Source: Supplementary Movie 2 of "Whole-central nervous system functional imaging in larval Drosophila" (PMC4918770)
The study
The authors build a fast multi-view light-sheet microscope and analysis software to record calcium activity throughout the isolated, non-transparent central nervous system (brain lobes, suboesophageal ganglion and ventral nerve cord) of Drosophila larvae.

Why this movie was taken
It shows the one-photon recording as image data beside the processed signal. A third-instar CNS, dissected out and embedded in agarose in saline, expresses the calcium indicator GCaMP6s in all neurons (57C10-GAL4, UAS-GCaMP6s; brighter when calcium rises). No stimulus is described. Both panels are maximum-intensity projections of the same specimen. Left: GCaMP6s fluorescence, background-corrected. Right: ΔF/F, the fluorescence change relative to a sliding baseline, in grey from 0.3 to 3.0. Excitation 488 nm; whole volume imaged at 5 Hz (0.2 s apart) for one hour, of which the movie shows selected parts. The clock counts from imaging onset, 480.0 s in the first frame and 1359.6 s in the last. Scale bar 50 µm.

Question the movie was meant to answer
Where and when does calcium activity change across the isolated CNS, and does it show any organised pattern in space and time?

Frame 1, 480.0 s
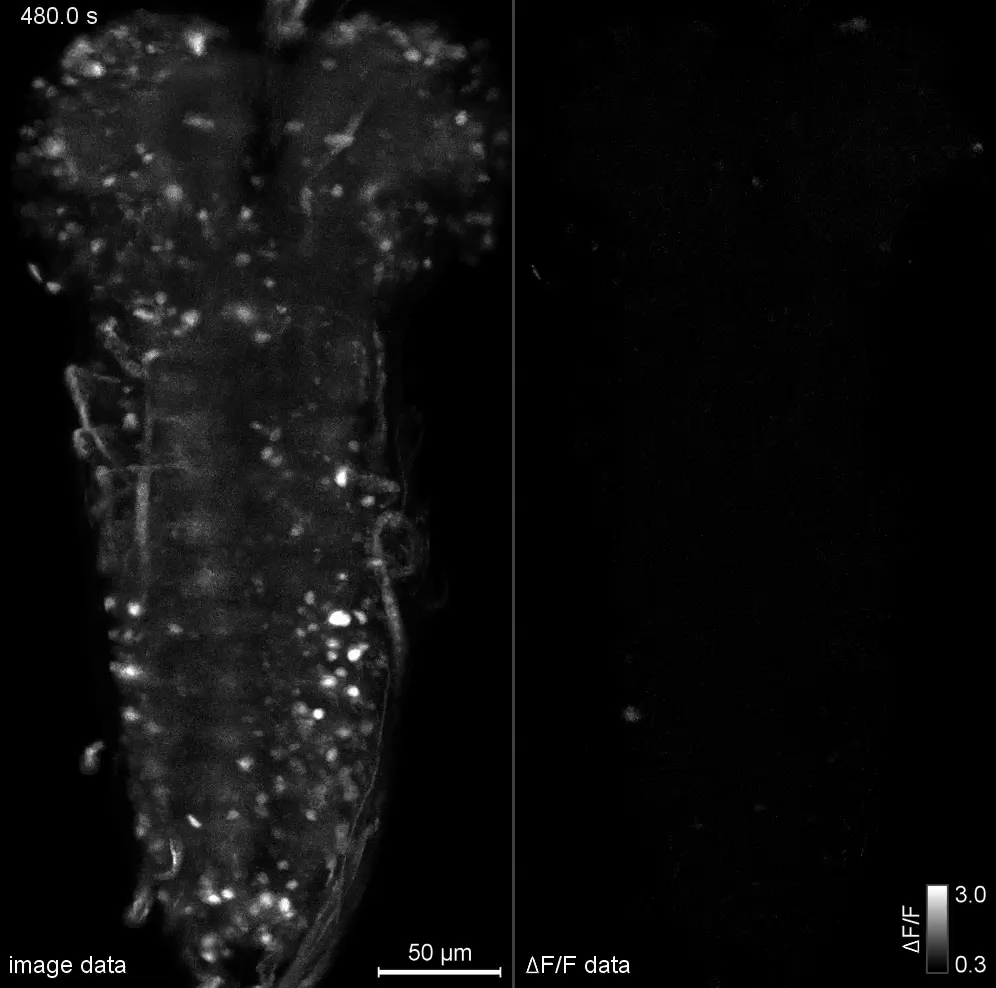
This is the isolated central nervous system of a third-instar larva: two brain lobes joined through the suboesophageal ganglion to the segmented ventral nerve cord, with cut nerves trailing alongside. Neuronal cell bodies sit in an outer cortex, here the scattered bright GCaMP6s spots, while their axons and dendrites meet in the central neuropil, the dimmer core of the cord. When neurons fire, calcium enters through voltage-gated channels and GCaMP6s brightens, lagging and smoothing the underlying spikes.

In other work, the isolated cord still generates locomotor rhythms without muscles or sensory feedback: activity travels from segment to segment, posterior to anterior for forward crawling and the reverse for backward crawling. With no stimulus described, this recording can test whether such self-generated patterns appear, and how the brain takes part.

At this moment the cord is between any large bouts of activity. ΔF/F is almost empty, with only a soma at the cord's lateral edge and a few small spots in the lobes above baseline, and no segment of neuropil is lit. The brightest abdominal somata barely register in ΔF/F, so their brightness probably reflects strong indicator expression or steadily raised calcium rather than a fresh rise.

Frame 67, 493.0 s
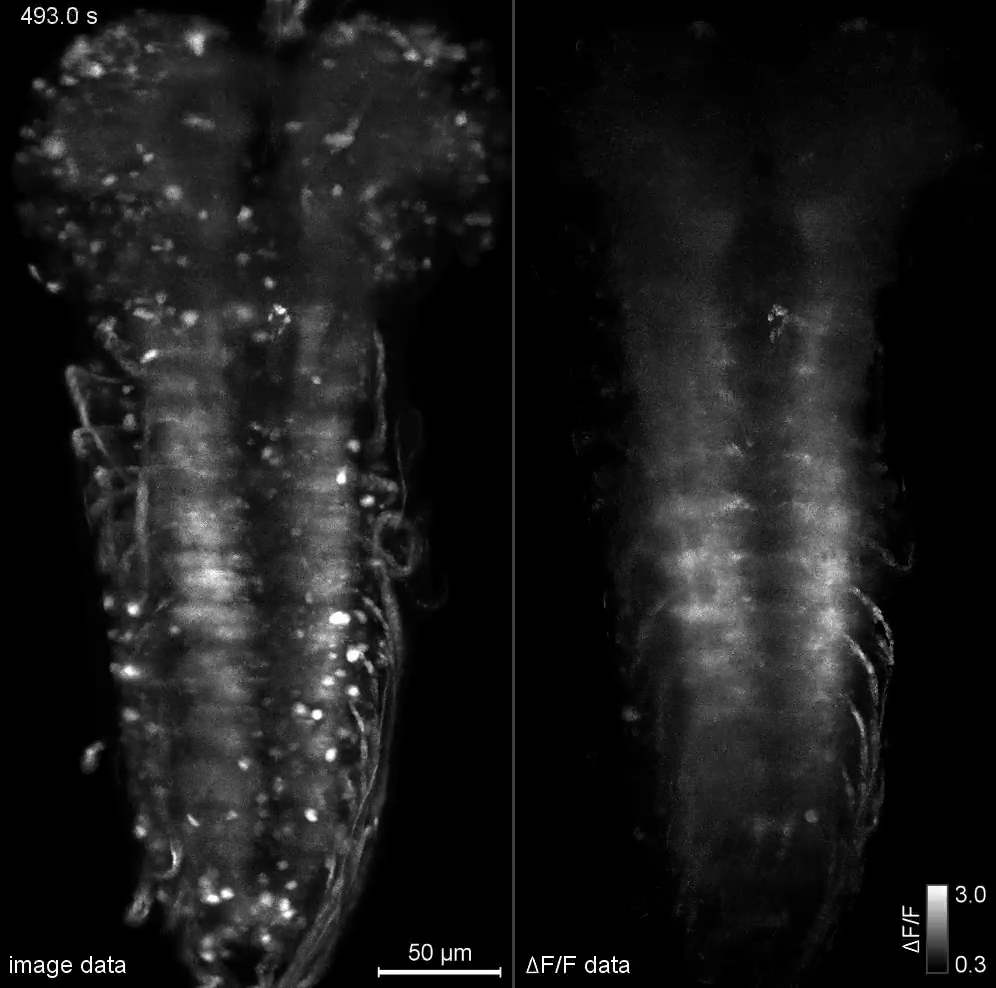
The cord has broken its silence with a self-generated bout that looks like the start of a backward-type wave. Calcium stays near baseline for about nine seconds, then rises within roughly four: a weak, paired increase along the thoracic and anterior abdominal neuropil comes first, and by 493 s the peak sits in mid-cord segments while the posterior tip remains dim. This front-to-back order fits the fictive backward pattern, but one advance is not yet a full wave.

Left and right neuropil rise together, separated by a quieter midline, so the two sides are probably recruited by shared or cross-coupled premotor circuits. Several abdominal nerve roots also light up, most clearly on one side. Sensory axons are cut off from their cell bodies, so these are probably motor axons carrying output to absent muscles.

A small midline structure near the suboesophageal–thoracic border brightens before the strong cord rise; whether it helps trigger the bout is unknown. The brain lobes change little.

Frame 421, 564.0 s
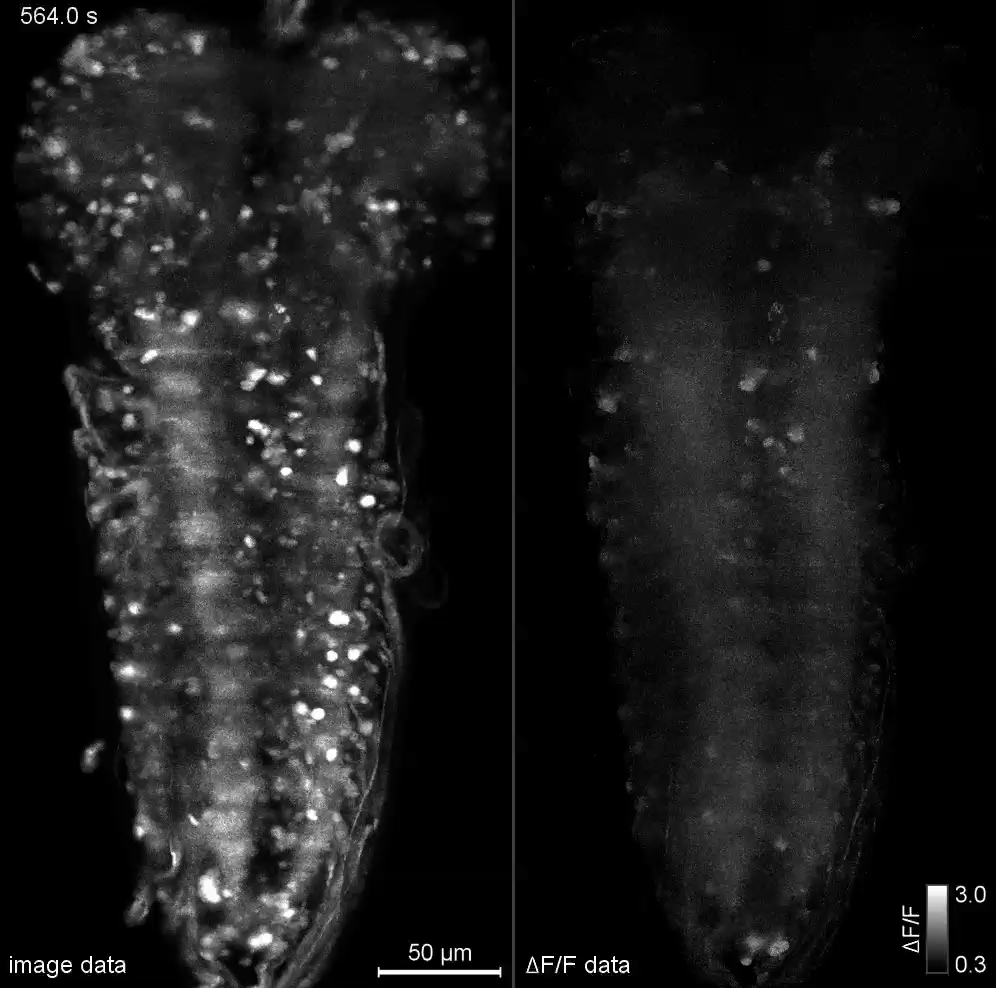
The cord completes its first backward-type wave and launches three more before quietening. The peak reaches the posterior abdomen by about 495 s; further fronts start in anterior abdomen and sweep to the hind abdomen at about 506–509, 519–521 and 538–540 s, each taking two to three seconds. Nerve roots brighten with the sweeps, consistent with motor output.

Between sweeps, thoracic and anterior abdominal neuropil alternates, first one side and then the other being stronger, most clearly from 499 to 528 s. In the isolated larval CNS such anterior asymmetry often accompanies backward waves and resembles turning (PMC4637366), a possible reading here. Activity then weakens: a burst near 550 s lights mid-cord without clear travel, and posterior neuropil flares near 556 and 561 s without a wave following, probably failed starts.

Many somata follow a slower course. A midline cluster and cells along the cord's edges brighten by 517 s and stay raised through several waves. Prolonged firing or slow calcium clearance could explain this; the midline cells may be neuromodulatory, but their identity is unknown. They remain bright in raw GCaMP6s at 564 s, so the sliding baseline may exaggerate their ΔF/F decline. Brain-lobe neuropil rises only faintly.

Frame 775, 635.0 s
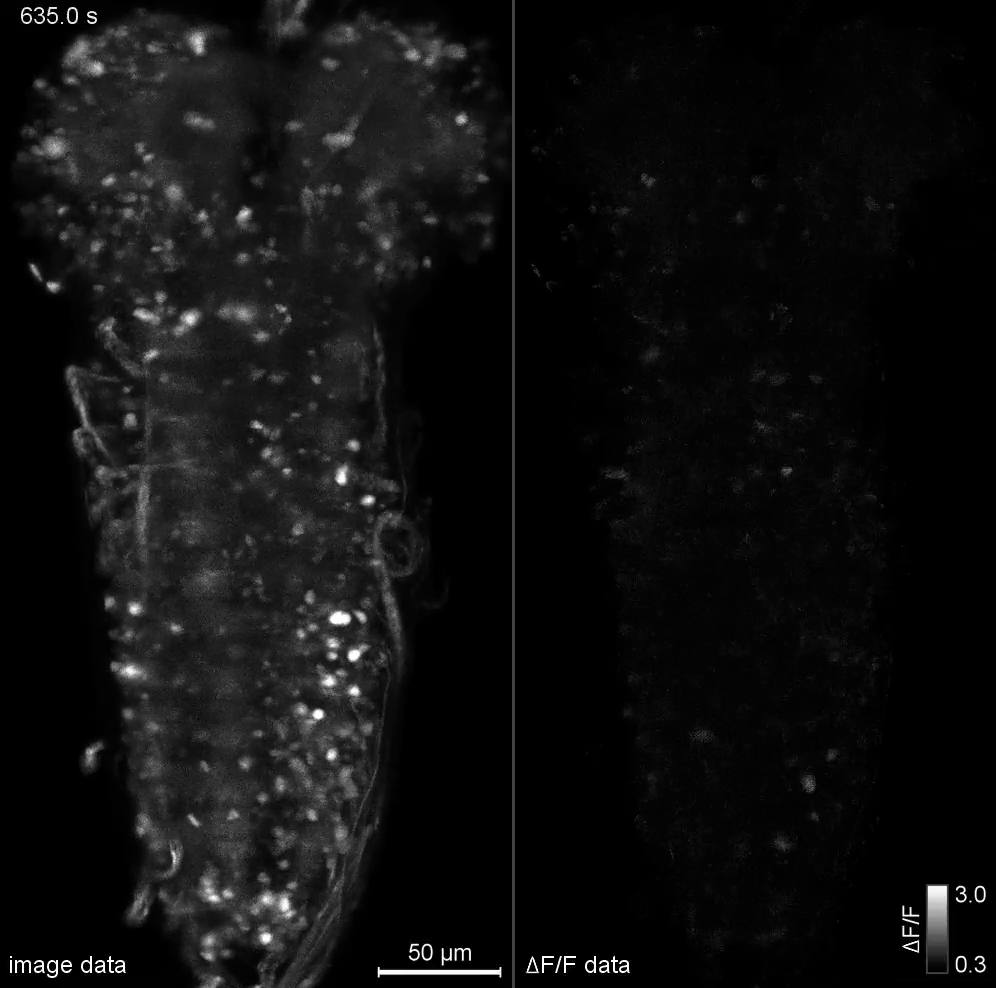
The cord fires one more weak burst, falls silent, then produces a forward-type wave. Mid-cord segments flash almost together near 569 s, and neuropil is nearly empty by 588 s. From about 591 s the hind end and, more weakly, the thorax light; the peak then moves from hind abdomen at about 595 s to anterior abdomen by 598 s. A second burst follows near 603 s, strongest in mid-cord and nearly simultaneous along it, so the cord can also co-activate many segments without a full wave. Neuropil activity fades through 611 s and is gone by 623 s.

While the hind end fires, small paired patches flanking the midline light in segments ahead of it, probably homologous neurites driven by long-range input. Segmental bands reach toward the midline, probably commissural fibres that help couple the two sides.

Somata again outlast the neuropil: midline and edge cells peak around 611 s, linger at 623 s and mostly fade by 635 s. The midline cells now dim in raw GCaMP6s too, so their calcium really falls, beyond any baseline effect. The brightest abdominal somata stay bright throughout, supporting strong expression or steady calcium.

A cell group at one lobe's base brightens with the activity and fades afterwards, perhaps linked to the cord.

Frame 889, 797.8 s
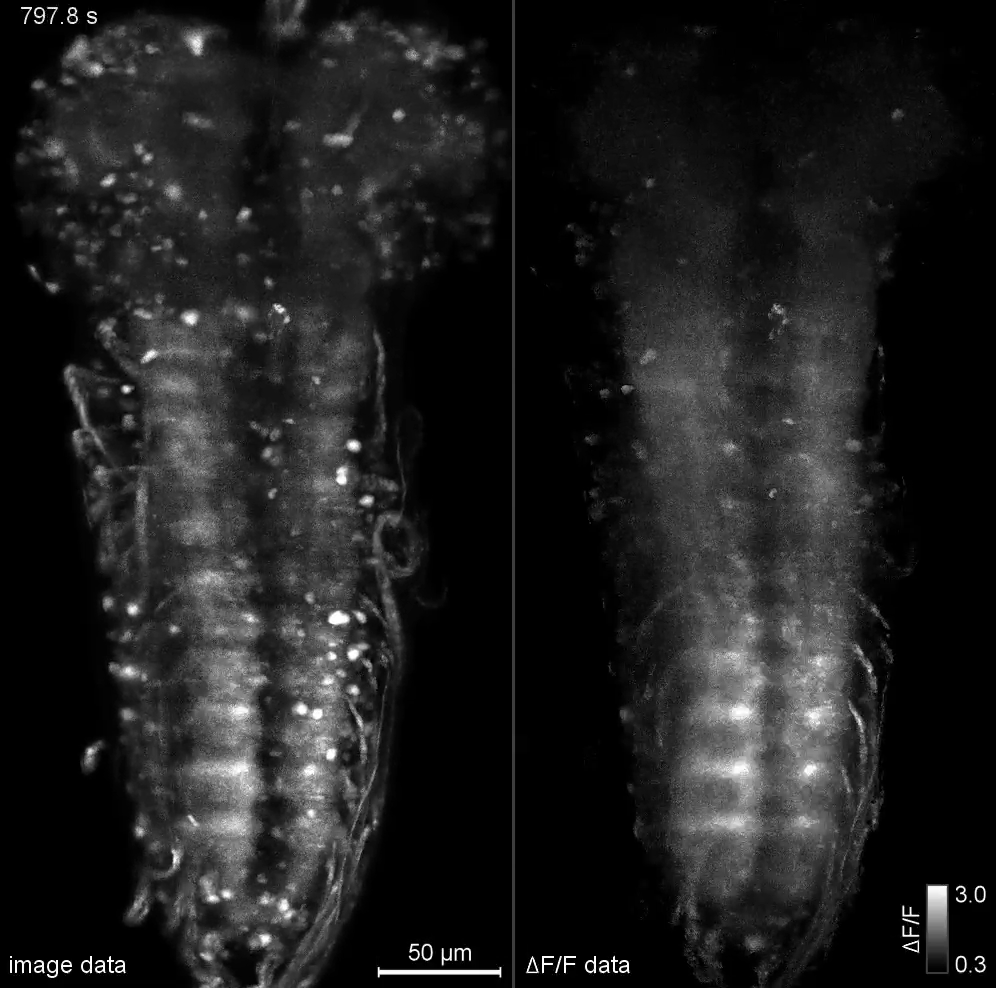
The cord starts a new bout from near-complete silence, and this one builds in stages. The movie skips most of the interval; at 778.8 s almost no neuropil is active. Thoracic and anterior abdominal neuropil then rises gently on both sides from about 782 s. At 794 s posterior segments flash together while mid-cord between them is dimmer, then sag a little by 796.8 s without any front moving forward. At 797.8 s the posterior abdomen rises again, steeply, and becomes the strongest region while the thorax stays raised.

The first posterior flash is probably a failed start: in other isolated preparations, about a quarter of posterior synchronous bursts are not followed by a wave (PMC4637366). A separate posterior generator, perhaps released by the anterior activity, fits better than one wave sweeping backward. The second rise could begin a forward-type wave, but no forward advance is established yet.

The posterior bands mark repeated segmental circuits. They stop at a dark midline, so my commissural reading is weaker here. Posterior nerve roots brighten with them, mainly on one side, consistent with motor output. The midline structure near the suboesophageal border flickers faintly before the thorax rises and grows with it, so an early role remains possible. Brain neuropil brightens only faintly.

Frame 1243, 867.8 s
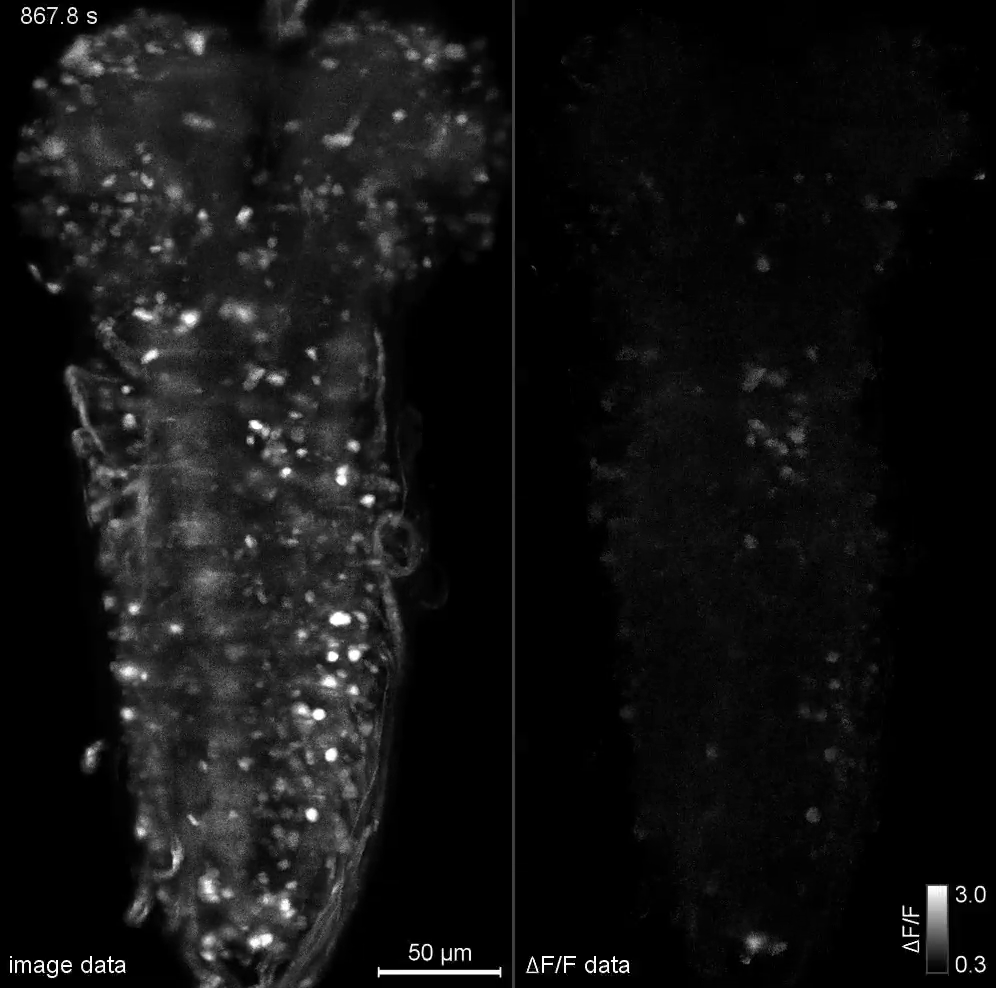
The cord completes a rapid forward-type wave, then switches to a train of five backward-type waves before falling silent. The forward peak moves from hind abdomen at about 798 s to the thorax by 801 s. From about 806 s, fronts start in the anterior abdomen and reach the hind abdomen near 808, 815, 823, 830 and 838 s. They repeat about every 7.5 s, and each crosses the abdomen in about 2.5 s. The cord therefore reverses direction without stopping first.

Between backward waves, thoracic and anterior abdominal neuropil stays raised but is often stronger on one side, and the favoured side changes several times, as in the first backward series. Shared drive may keep these segments active while the two halves compete. Nerve roots brighten with each backward wave, suggesting repeated motor output. Anterior activity pulses weakly near 847 and 855 s and is gone by about 866 s.

The midline somata brighten strongly through the train and outlast it. At 867.8 s they remain brighter in raw GCaMP6s than before the bout, so the sliding baseline probably exaggerates their ΔF/F fall. A cell cluster at the posterior tip peaks late, around 846 s. Brain-lobe neuropil brightens weakly on both sides, most near 805 s, then declines.

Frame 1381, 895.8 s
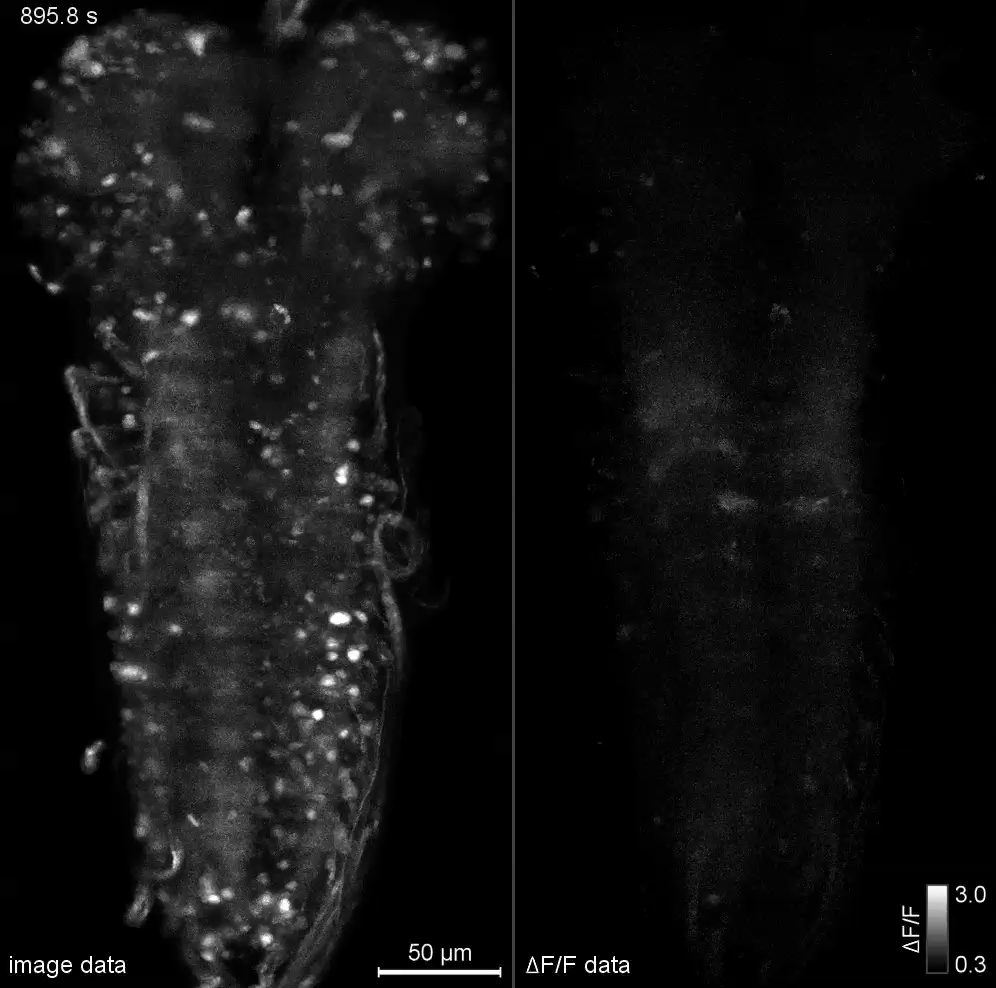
The cord reaches near-complete silence, then begins another self-generated bout at its anterior end. The midline and edge somata decline over about 20 s, as does the posterior-tip cluster. The midline and tip cells also dim in raw GCaMP6s, so their calcium really falls as firing ends and the cells clear it.

At about 895 s, thoracic and anterior abdominal neuropil rises on both sides of a darker midline within a second or two, while the posterior abdomen stays weaker. The strongest signal is a matched pair of narrow transverse patches in one segment near the thoracic–abdominal border, probably homologous neurites recruited by shared or cross-coupled input. This repeats the anterior-first onset seen before 493 s and around 782 s. It could begin a backward-type wave or prime a posterior bout; no travel is established yet.

The midline structure near the suboesophageal border stays dim until it brightens together with the thorax, so it gives no sign of leading this bout. Brain neuropil stays quiet, so nothing visible there precedes the bout.

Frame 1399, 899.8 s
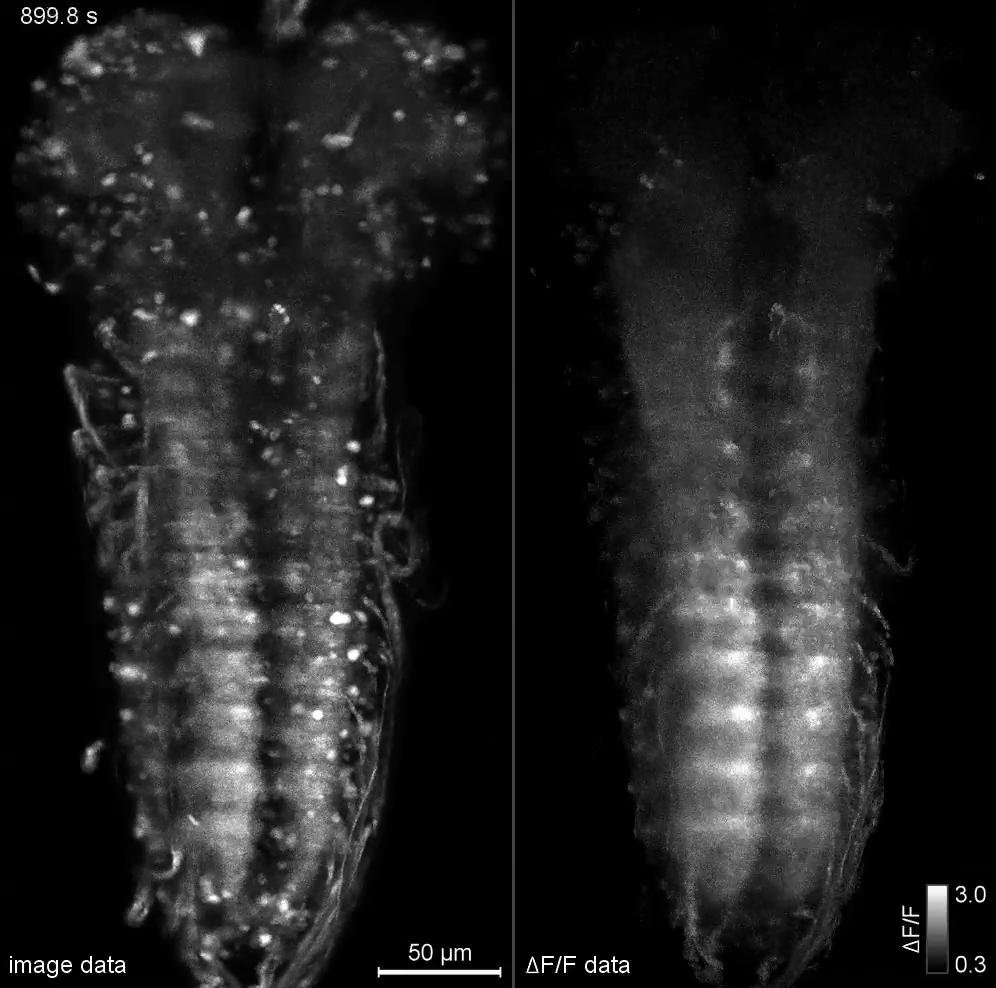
The cord now launches a forward-type wave, and this time its travel is resolved. The anterior activity at 895.8 s did not begin a backward wave, so of my two readings only the priming of a posterior bout survives. Posterior abdominal neuropil rises on both sides at 896.8 s and is strongest near the hind end by 897.8 s. The active front then passes through mid-abdomen at 898.8 s and reaches anterior abdominal segments by 899.8 s. Meanwhile the hindmost bands begin to dim, so the peak moves forward too.

Each segment probably excites the next one ahead, while local inhibition helps end its activity; neither connection is visible here. Overlapping segments could reflect both sustained firing and slow GCaMP6s decay. Posterior nerve roots brighten first and more anterior ones follow, strengthening the motor-output reading.

Thoracic neuropil rises in parallel while anterior abdomen is still dim, so it is recruited separately, ahead of the wave. Brain-lobe neuropil changes little.

